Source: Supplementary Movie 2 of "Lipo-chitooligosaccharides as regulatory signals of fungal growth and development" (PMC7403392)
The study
Lipo-chitooligosaccharides (LCOs) are short chitin chains carrying a fatty acid, known as signals from plant symbionts. The authors look for LCOs in the culture fluid of many fungi, and add synthetic LCOs, chitin oligomers or fatty acids to several fungi to test for effects on growth and development.

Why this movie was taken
It is a close view from the experiments on the yeast Candida glabrata. Cells were put in RPMI 1640 medium (10^6 cells per ml) with a sulfated LCO carrying a C16:0 (palmitic) chain, at 10^-9 M, in a chambered coverslip at 37 °C with 5% CO2. Single panel, time-lapse bright field, grey scale, with no fluorescent marker; no untreated control is shown. The methods give one image every 10 min over 12 h, but the file has 85 frames and no printed clock, so the exact frame timing is unsure. Scale bar 10 µm.

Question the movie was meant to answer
How do the shape, growth and arrangement of C. glabrata cells behave over hours in the presence of this LCO?

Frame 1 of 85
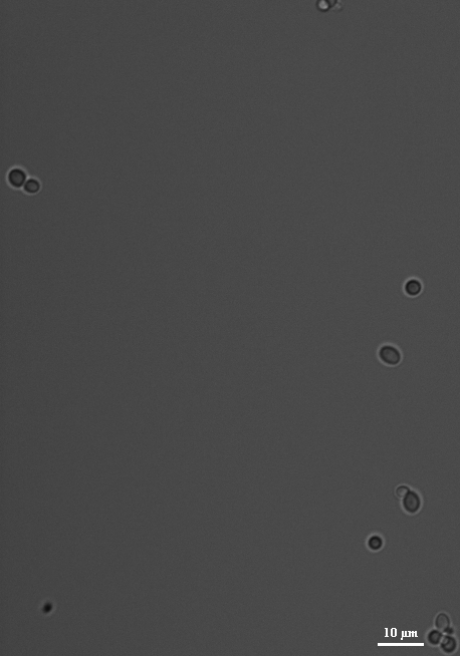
Candida glabrata is a haploid yeast that normally multiplies by budding. A mother cell chooses a site, uses Cdc42 and actin to direct secretion and wall synthesis there, and builds a daughter through a septin-ringed neck. Chitin strengthens that neck, and wall-degrading enzymes later cut the septum so the daughter can leave. Unlike C. albicans, this species does not readily form true hyphae, though some conditions produce chains of elongated pseudohyphal cells that stay attached. Its wall adhesins can also hold cells together. The experiment asks how shape, budding and separation proceed in nanomolar sulfated C16:0 LCO. How such a signal would be sensed here is unclear, and without an untreated control the movie alone cannot assign a behaviour to it.

At the start the population is sparse and in the yeast form. Single cells are round to oval, about 4–5 µm long, and none is filamentous. Some appear to be within the division cycle: one cell touches a smaller partner, probably a daughter, and another carries a small, paler body that could be a bud or a neighbour out of focus. A few cells already sit together in one corner, so some contact precedes any growth seen here. Bare space around most cells will let their descendants be followed.

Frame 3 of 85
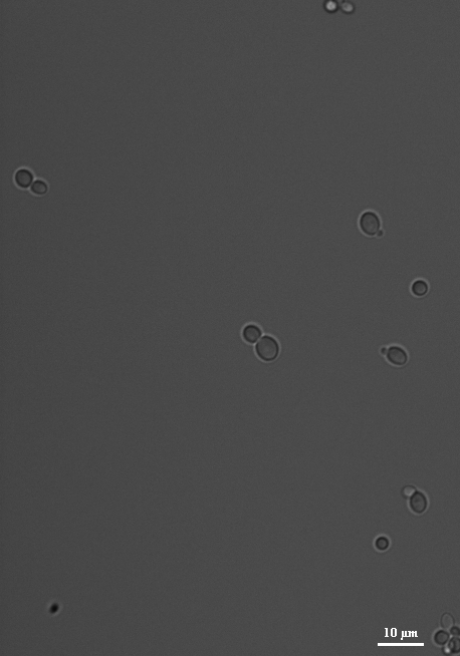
At least one cell now appears to commit to division. The isolated oval cell, smooth-walled until the preceding frame, carries a knob about 1 µm across at one end. This is most likely a new bud, although a small particle sticking there is not excluded until it is seen to grow. In budding yeasts, G1 cyclin–CDK activity triggers Cdc42 polarisation, and actin-guided secretion then softens and extends the wall at one spot, so a bud can appear within minutes once the site is set. The knob is compact, as in ordinary yeast budding, with no sign of a filament.

The two small round cells remain unbudded, perhaps because they are still in G1 and below the size needed to start. The budded cell and the mother with a large daughter that appear in bare space must have settled from the medium, because no parent was there. So cell number here is rising by arrival as well as by division.

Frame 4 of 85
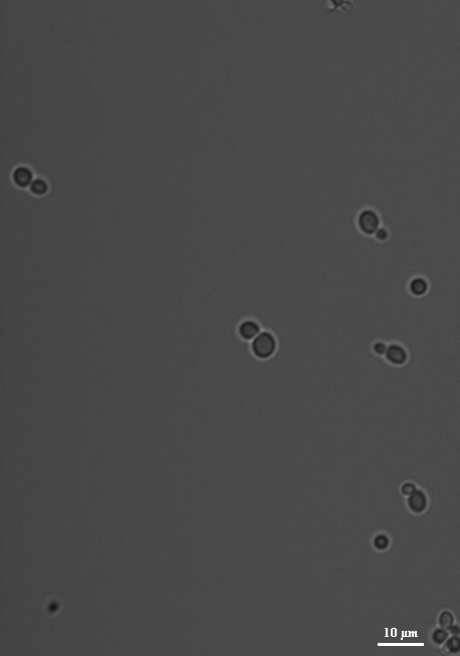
The cells are channelling growth into their daughters. The knobs on two oval mothers have each widened from roughly 1–1.5 µm to about 2.5 µm since the preceding frame, while the mothers have barely changed size. A stuck particle would not enlarge this way, so the isolated cell's knob is confirmed as a bud. A slight focus change may exaggerate the gain but is too small to explain it. In budding yeasts, polarised secretion delivers membrane and wall enzymes to the bud, and turgor expands its newly made wall. These buds are rounding, which suggests that growth is spreading over the bud surface rather than staying at a tip as it would in a filament.

The pale body on the lower mother now resolves as a small walled cell, so it is probably also a bud. The larger mother–daughter pairs remain in contact, though bright field cannot show whether their septa are complete. Both small round cells are still unbudded.

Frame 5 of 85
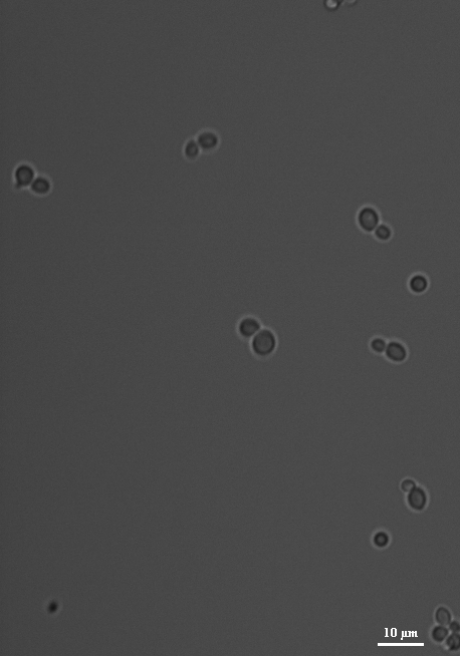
The growing daughters keep taking most of the new growth. On the two oval mothers the buds have widened again, from about 2.5 to just over 3 µm, while the mothers stay nearly the same size. The buds are now short ovals, so wall expansion still gives yeast-form daughters, with no sign of a filament.

In the pair at the left edge, the larger cell, smooth in the preceding frame, now shows a small knob on its flank, away from the contact with its partner. If the knob enlarges, this is a new bud made while the presumed daughter is still attached. In budding yeasts, a mother can re-bud once cytokinesis is complete but before the septum is digested, and often does so before her smaller daughter. Rapid cycling with slow separation would build clusters without any cell movement.

A connected pair has also appeared in bare space, so cells are still settling. The two small round cells remain unbudded.

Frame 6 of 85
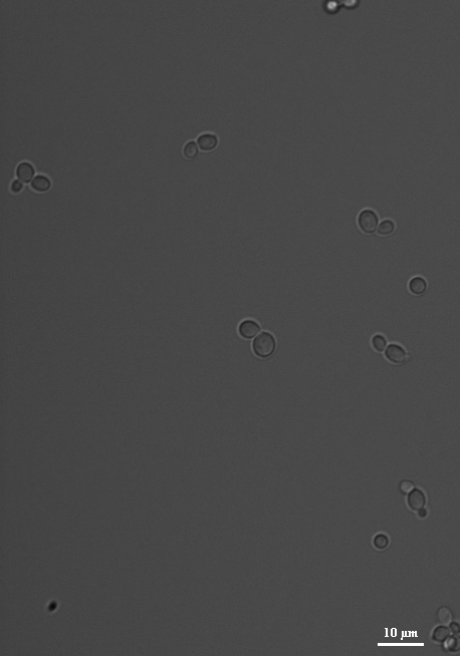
Mothers are budding again while earlier daughters remain attached. In the pair at the left edge, the knob has grown from about 1 µm to over 2 µm, which confirms a second bud and makes a three-cell cluster by division alone. The lower oval mother has a new 1.5–2 µm bud at the pole opposite its pale partner. Another mother has a faint knob opposite its daughter, too weak to call yet. If real, it follows the first bud by only a few frames, fast for this yeast at 10 min per frame.

The upper right daughter has lengthened and pivoted around its contact with the mother. This suggests that the septum is partly cleaved, leaving a wall hinge, although settling or fluid movement could also turn it. Separation seems to lag behind division, which would build branched clusters of yeast-form cells. Daughters are slightly more oval but not filamentous. The two round cells are still unbudded.

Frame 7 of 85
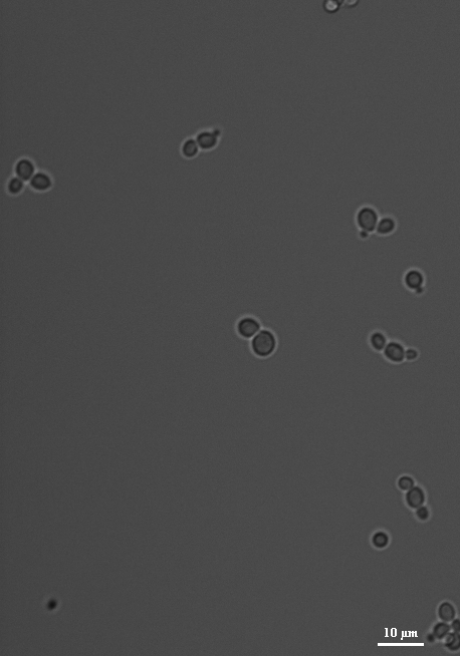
A new round of budding is under way, and it starts in the mothers. Three cells that had smooth outlines in the preceding frame now carry knobs of about 1–1.5 µm: the mother of the upper pair, the upper right mother, and the upper of the two round cells. A focus shift darkens all edges but would not add a knob at one spot. The round cell's knob fits the idea that it had been waiting in G1; its neighbour still waits.

The faint knob beside the right-hand pair is now about 2.5 µm wide, confirming a second bud. Attached daughters grow but show no clear buds of their own. In budding yeasts, smaller daughters usually spend longer in G1, which probably explains this lag.

Most second buds arise opposite the first daughter, making short rows of three, but the upper right mother's arises at the same end as hers. Site choice is therefore mixed. Every bud remains compact and yeast-like.

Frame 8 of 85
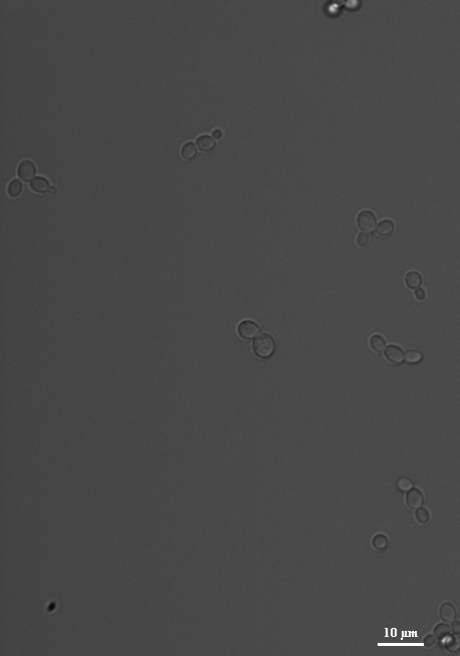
The second generation of buds is now filling out, and a presumed first daughter seems to be starting her own. In the left-edge cluster, the larger attached partner carries a new knob of about 1 µm at the end away from the mother. If it grows, this cell has reached budding competence while still attached, ending the earlier picture of mothers alone re-budding.

The knobs on the upper pair, the upper right mother and the round cell have widened from roughly 1.5 µm to about 2–3 µm, confirming them as buds. The right-hand row's terminal bud has lengthened to about 4 by 3 µm. A focus shift makes these widths approximate, but it would not enlarge small buds so selectively. The buds are short ovals with narrow necks, as in yeast-form growth.

The large central pair and the remaining single round cell show no bud. The population is therefore asynchronous, with three-cell groups persisting because separation still lags.

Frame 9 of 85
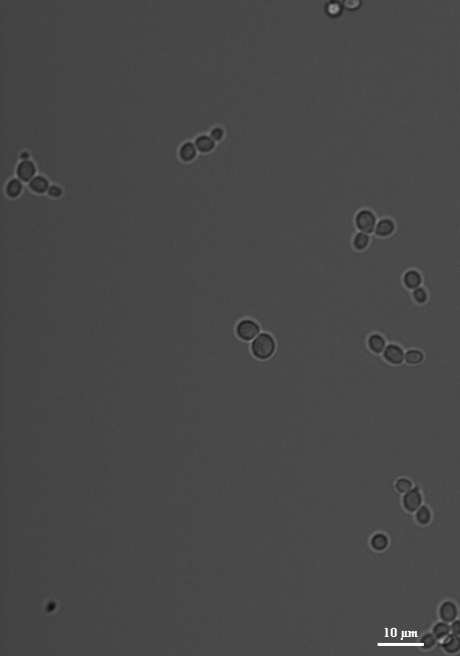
The left-edge mother has begun a third bud while both earlier daughters remain attached. Its upper pole, smooth in the preceding frame, now carries a knob of about 1.5–2 µm, facing away from the other two. Her second bud emerged only four frames ago, roughly 40 min at the stated interval. That is quick even for this yeast, so the true frame spacing may be longer.

The attached daughter's knob has grown from about 1 to nearly 3 µm, which confirms that she is now budding too. Two generations are therefore adding cells to one cluster, and it branches because mother and daughter build at separate sites before anything detaches. The other attached partner shows no bud.

Elsewhere the recent buds keep filling out as short ovals. A focus shift thickens every outline and exaggerates their width. The central pair and the single round cell remain unbudded, perhaps still in G1 or slow to resume growth.

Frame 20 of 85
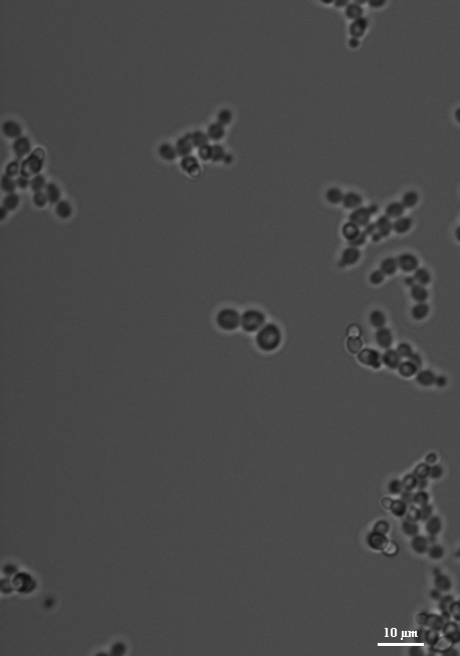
The attached families are now dividing almost exponentially and growing into branched clusters. The upper right trio has become about a dozen cells, roughly one doubling every five or six frames. That is about an hour at the stated interval, which is brisk but plausible, so it weakens my earlier doubt about frame spacing. Mothers and daughters both bud, many daughters first at their free end and later on the flank, so rows fork. The pair to the right grew as a bending row without separating. Septum cleavage apparently still lags, perhaps with adhesins helping, but every cell remains a short oval, not a filament.

Crisply outlined cells overlap darker, blurred neighbours, so clusters are now growing out of one plane.

The large central pair lags: one cell made a single bud, now nearly mother-sized, while its partner stays unbudded. The waiting round cell now has two attached bodies, probably buds. A small group appeared at the left edge all at once, so it settled or drifted in.

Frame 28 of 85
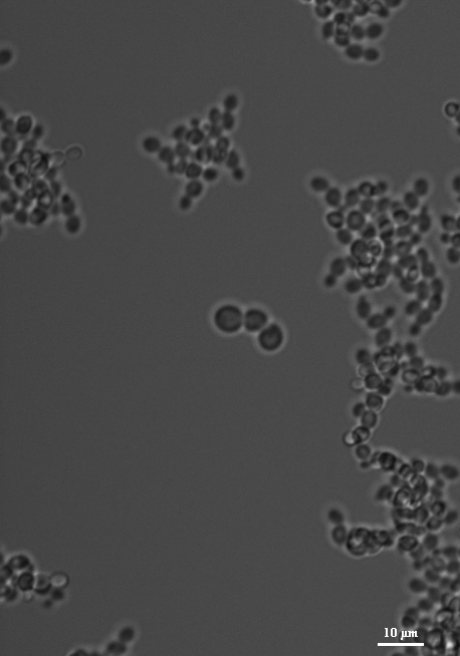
Neighbouring families are now joining as budding carries their branches into one another. The upper right cluster and the bending row beside it met first. Later, a row reaching down from the family below met one rising from the lowest large cluster, forming a bridge one or two cells wide. Contact alone does not prove adhesion, though wall adhesins could now help hold unrelated cells together. Some linking cells swung between frames, as expected of daughters on a flexible septal hinge.

The isolated upper cluster rose from about a dozen cells to roughly twice that, so division has not clearly slowed. More cells overlap out of focus, so clusters are thickening. Cells remain short ovals, without filaments.

The central trio made no bud, but its outer cell, the daughter, is swelling: it has grown from about 4.4 to 6 µm across since frame 20, roughly 2.5 times the volume if it is a sphere, and now exceeds its own mother. Her width beside it has barely changed at the same focus, so this is real growth without division. The wall is expanding all around instead of at a bud site. As neighbours share the medium, the cause is probably particular to this group; a newborn cell that grows steadily is unlikely to be held back by age or loss of viability, and a cell-cycle delay is more plausible.

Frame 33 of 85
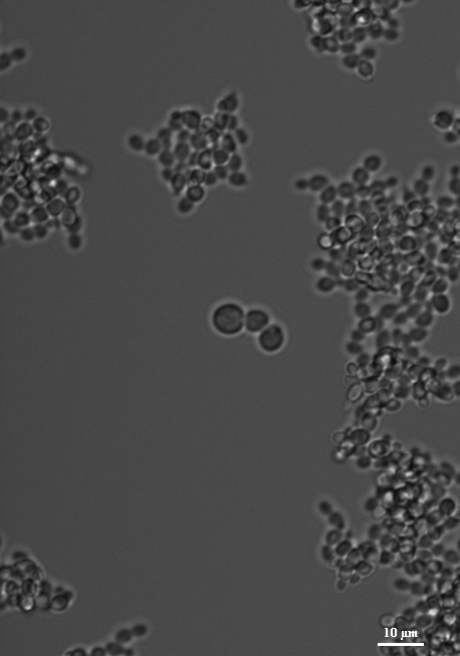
The families are now filling in their own gaps as well as spreading. The isolated upper cluster has gained cells and packed the spaces between its arms while widening from about 26 to 30 µm, with a footprint about a quarter larger, and more crisply focused cells overlap those beneath. Daughters budding into occupied space probably push one another sideways and upward, while attachment keeps them from dispersing.

The same process thickens the bridge between the right-hand families. Several small oval cells have emerged along its free side, and the space above it has closed into an almost continuous mat. In the lowest large cluster, the overlapping side branch spread into a flatter group within one frame, too quickly for growth. This suggests that cells tipped or slid on flexible contacts.

Free ends are still budding, as a row at the bottom edge has gained a terminal cell. No filament is visible; the elongated pale bodies on the left-hand cluster are probably tilted or defocused cells. The central trio remains unbudded. Its outer cell is still swelling, from about 6 to 6.7 µm across, while the partner beside it stays near 4.7 µm, so the cell keeps making wall and volume without starting a bud.

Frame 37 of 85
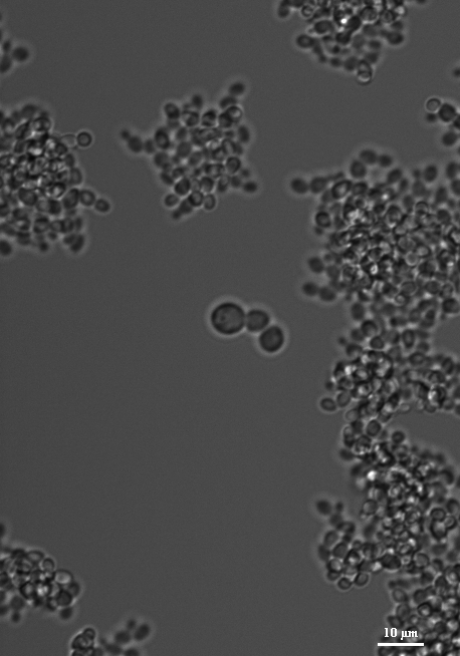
The clusters are now growing in depth as well as outward, because daughters born among packed, attached sisters have little lateral room. The isolated upper cluster has widened from about 30 to 33 µm and its footprint has grown by about a quarter again, while more cells overlap in its middle and small ovals have been added along its lower edge. The bridge between the right-hand families is no longer a thin row. Its free side has filled over successive frames with short ovals, probably from local budding helped by shifting of loosely hinged cells.

Such hinges probably also explain how the left-hand cluster's projecting row swung into focus within one or two frames, too fast for growth. The pale elongated bodies there have given way to two rounded cells, which supports tilted or defocused yeast cells over filaments.

Growth continues at free ends too: the hooked branch of the lowest large cluster bears a small new bud-like knob on its flank. The central trio still makes no bud. Its outer cell has nearly stopped swelling at about 7 µm, a gain since frame 33 too small to separate from the focus change.

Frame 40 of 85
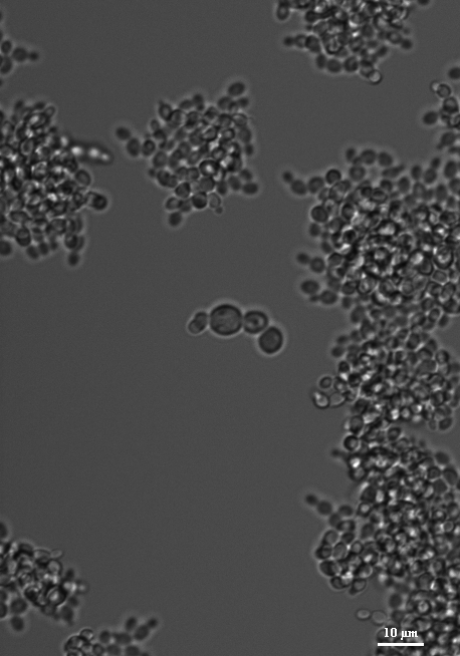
The largest cell of the central trio, the swollen daughter, has started her first bud after about 25 frames of growth without division. Her free end was smooth at frame 37, then carried a knob of about 1 µm, next a bud of roughly 2.5 µm, and now an outgrowth about 5 µm long. This is at least as fast as budding elsewhere, so the cell was delayed, not dead or unable to grow. Her width has stayed near 7 µm since the bud appeared, as expected if wall growth has moved from the whole surface to one site. A long G1 or checkpoint delay with continued growth would explain her size. The outgrowth now looks two-lobed, with the second lobe on the far side of the first. Two frames seem too short for a daughter to finish a cycle and bud herself, so the young bud may be redirecting its growth to one spot. The other two trio cells remain unbudded.

Free tips elsewhere keep budding: the side branch of the lowest large cluster gained a terminal bud that widened to about 2 µm. The left cluster's projecting row turned bright and blurred, probably because it swung or grew out of the focal plane. No filaments are evident elsewhere.

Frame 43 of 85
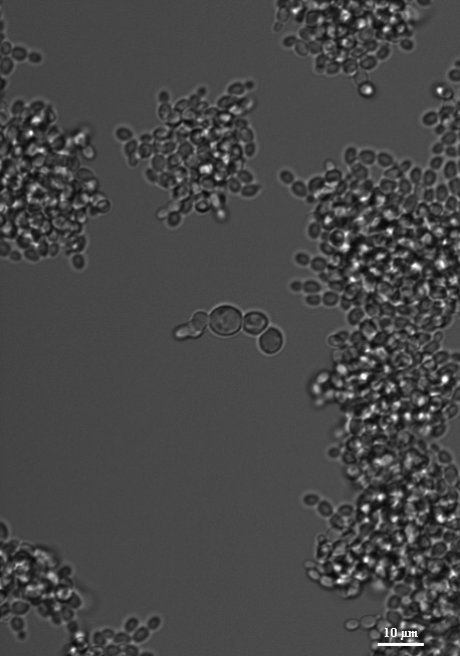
The long-delayed central cell's outgrowth is now extending away from its round base. It has lengthened from about 5 to 8 µm and has a rounded part against the mother, a constriction, and a longer distal part that continues the second lobe. The gain lies in that distal part, so secretion and wall synthesis are probably focused there instead of rounding up the bud. It may be the bud's own polarised extension or a bud of its own; the lobe appeared only two frames after the outgrowth emerged, which favours the first, but no septum is resolved. Its uneven outline could be a tilted cell, and the constrictions argue against a true hypha. Its two other trio partners still make no bud, so resumption is an individual decision within one attached group.

Free ends elsewhere keep growing: a row on the large right-hand family gained a bud that widened to about 2 µm. The left cluster's bright projecting row shortened and merged with the cluster edge over two frames, which supports swinging on a flexible contact rather than cell loss. Most cells remain short ovals, and the clusters keep thickening.

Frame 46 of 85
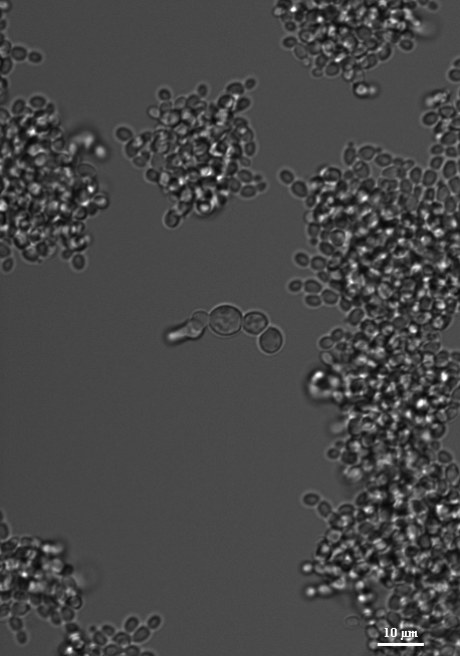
The daughter line of the long-delayed central cell keeps extending. Over three frames its distal part has lengthened steadily from the same base, taking the whole outgrowth from about 8 to roughly 10 µm, while the big mother and her two partners stay unbudded and unchanged in size. The end has become narrow, smooth and bright, with no clear constriction along it. My case against a filament is therefore weaker: this could be an elongated, pseudohypha-like cell, or small buds tilting out of focus. A visible septum or neck would decide.

Elsewhere, yeast-form budding continues. A cell on the bridge's free flank has a new small knob, and the isolated upper cluster's right-hand arm has gained short ovals.

Attached branches also keep shifting. Two short rows of blurred cells jut from the lowest large cluster within one frame, and the left cluster's bright row swings out again. Both are too abrupt for growth and fit tipping on flexible contacts, perhaps pushed by crowded dividing neighbours.

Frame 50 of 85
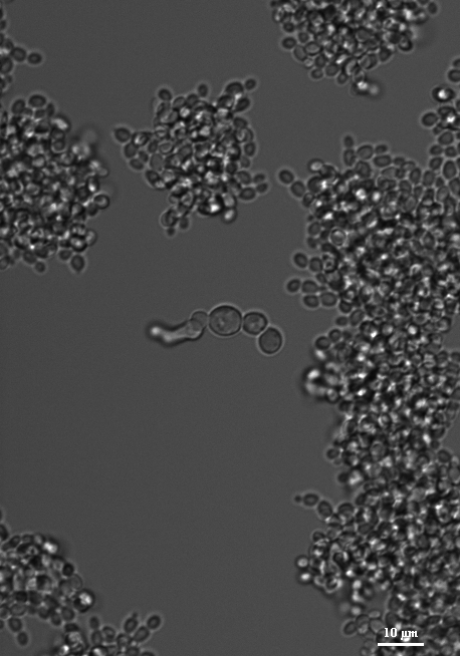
The daughter line of the long-delayed central cell is still growing by polarised extension at its far end. Over four frames the outgrowth lengthened steadily from about 10 to 13–14 µm, while the large mother and her two partners stayed unbudded. About 1 µm per frame, gained along a narrow process about 2–3 µm wide, suggests that secretion and wall synthesis remain focused at the tip instead of spreading to round up a bud. This favours an elongated, pseudohypha-like cell over stacked small buds. The constricted rounded base argues against a true hypha. The tip is now bulbous and bright with a slight narrowing behind it, perhaps a new bud or simply a defocused end. The authors' companion film of C. glabrata in another sulfated LCO shows the same sequence, a daughter that swells without budding and then bears an elongated outgrowth, so a contaminating yeast is unlikely to explain it. Without an untreated control, the LCO still cannot be credited.

Elsewhere, budding stays yeast-form: the terminal cell of the lowest cluster's side branch made a knob that grew to about 1.5–2 µm, and small ovals joined the isolated cluster's lower edge.

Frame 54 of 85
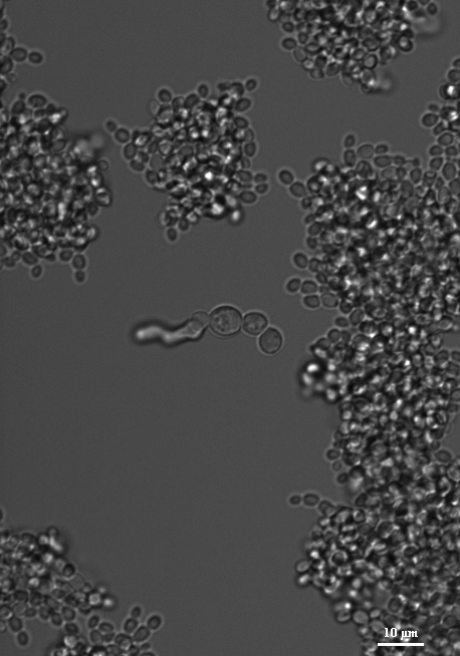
The long-delayed central cell's daughter line is still extending at its far end. The outgrowth has lengthened from about 13 to 16–17 µm, at about 0.9 µm per frame as before. Nearly all the gain lies beyond the slight narrowing behind the former bulbous tip: that narrowing has barely moved, while the part beyond it has grown from roughly 3 to 6 µm. So extension is confined to the tip region. The narrowing also lies at a bend in a process of otherwise fairly even width. Growth beyond it could therefore be a new, elongated bud, as in pseudohyphae, or one cell that changed direction; blur still hides any septum. The large mother and her two partners remain unbudded, so polarised growth stays confined to this line.

The surrounding families keep budding as short ovals. The isolated cluster's left arm has gained a terminal bud about 2.5 µm wide, a lower-edge cell of the left cluster has made another, and the lowest cluster's side-branch bud has enlarged. These yeast-form buds, bathed in the same LCO, argue against a uniform switch to filaments.

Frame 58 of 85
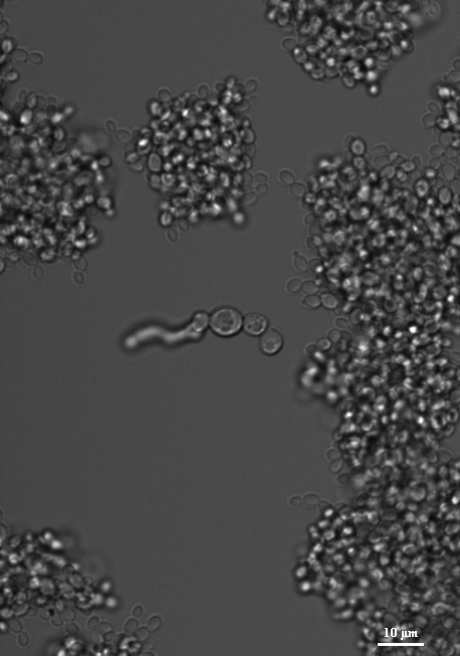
The daughter line of the long-delayed central cell is still extending its far end, but more slowly. Its outgrowth reaches about 19 µm from 16–17 µm, and tip advance has dropped from about 0.9 to 0.5–0.6 µm per frame, while it stays about 3 µm wide, so wall synthesis is probably still focused near the tip. With the focal plane now higher, the process looks smoother and wavy. The supposed narrowing resembles a bend, so one long cell remains as possible as a chain, and no septum is resolved. The large mother and her two partners remain unbudded.

The yeast-form families are spreading slowly too. The isolated cluster's footprint now grows only about 1% per frame, against roughly 5% before frame 40, although growth in depth is not counted. Many edge cells facing bare space, including the two-cell row above the lowest cluster, gained no clear bud over four frames, but a free cell on the right-hand family's flank has just started a knob. Crowding alone would not restrain free tips; nutrient depletion or acidification might. Continued budding higher in the clusters cannot be judged, because the refocusing reveals different layers.

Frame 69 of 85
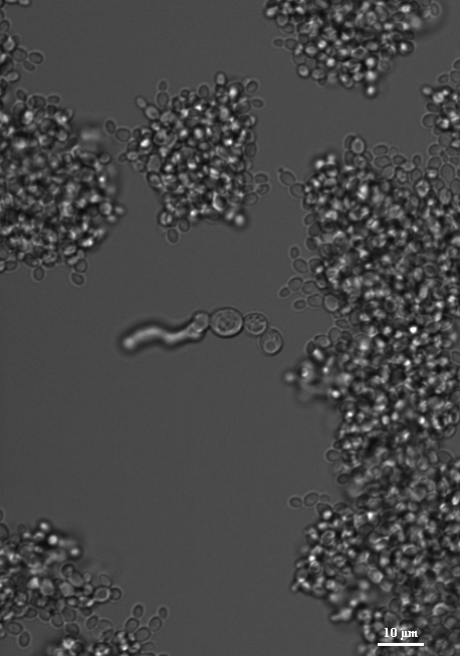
The population is moving towards arrest, and the elongated daughter line has now stopped growing too. Its tip crept about 0.5 µm further in the first two frames of this interval and then stayed put, leaving the outgrowth at about 19 µm with the same bends, whereas it earlier gained almost 1 µm per frame. The large mother and her two partners still make no bud. Because the outgrowth has open space ahead, crowding cannot explain the halt; shared nutrient depletion or acidification is plausible, though arrest specific to this cell is possible.

The yeast-form families still bud, but slowly. Several rim cells on the right-hand family's free flank gained one small oval daughter, a free row near the bottom edge gained another, and a cell facing the isolated cluster and one on the bridge beside the central trio have just started knobs. Others, including the two-cell row above the lowest cluster, gained none in about two former doubling times.

Blurred cells on the lower left cluster resolved over two or three frames into a fringe of ovals, probably by tipping on flexible contacts. Clusters otherwise remain intact.

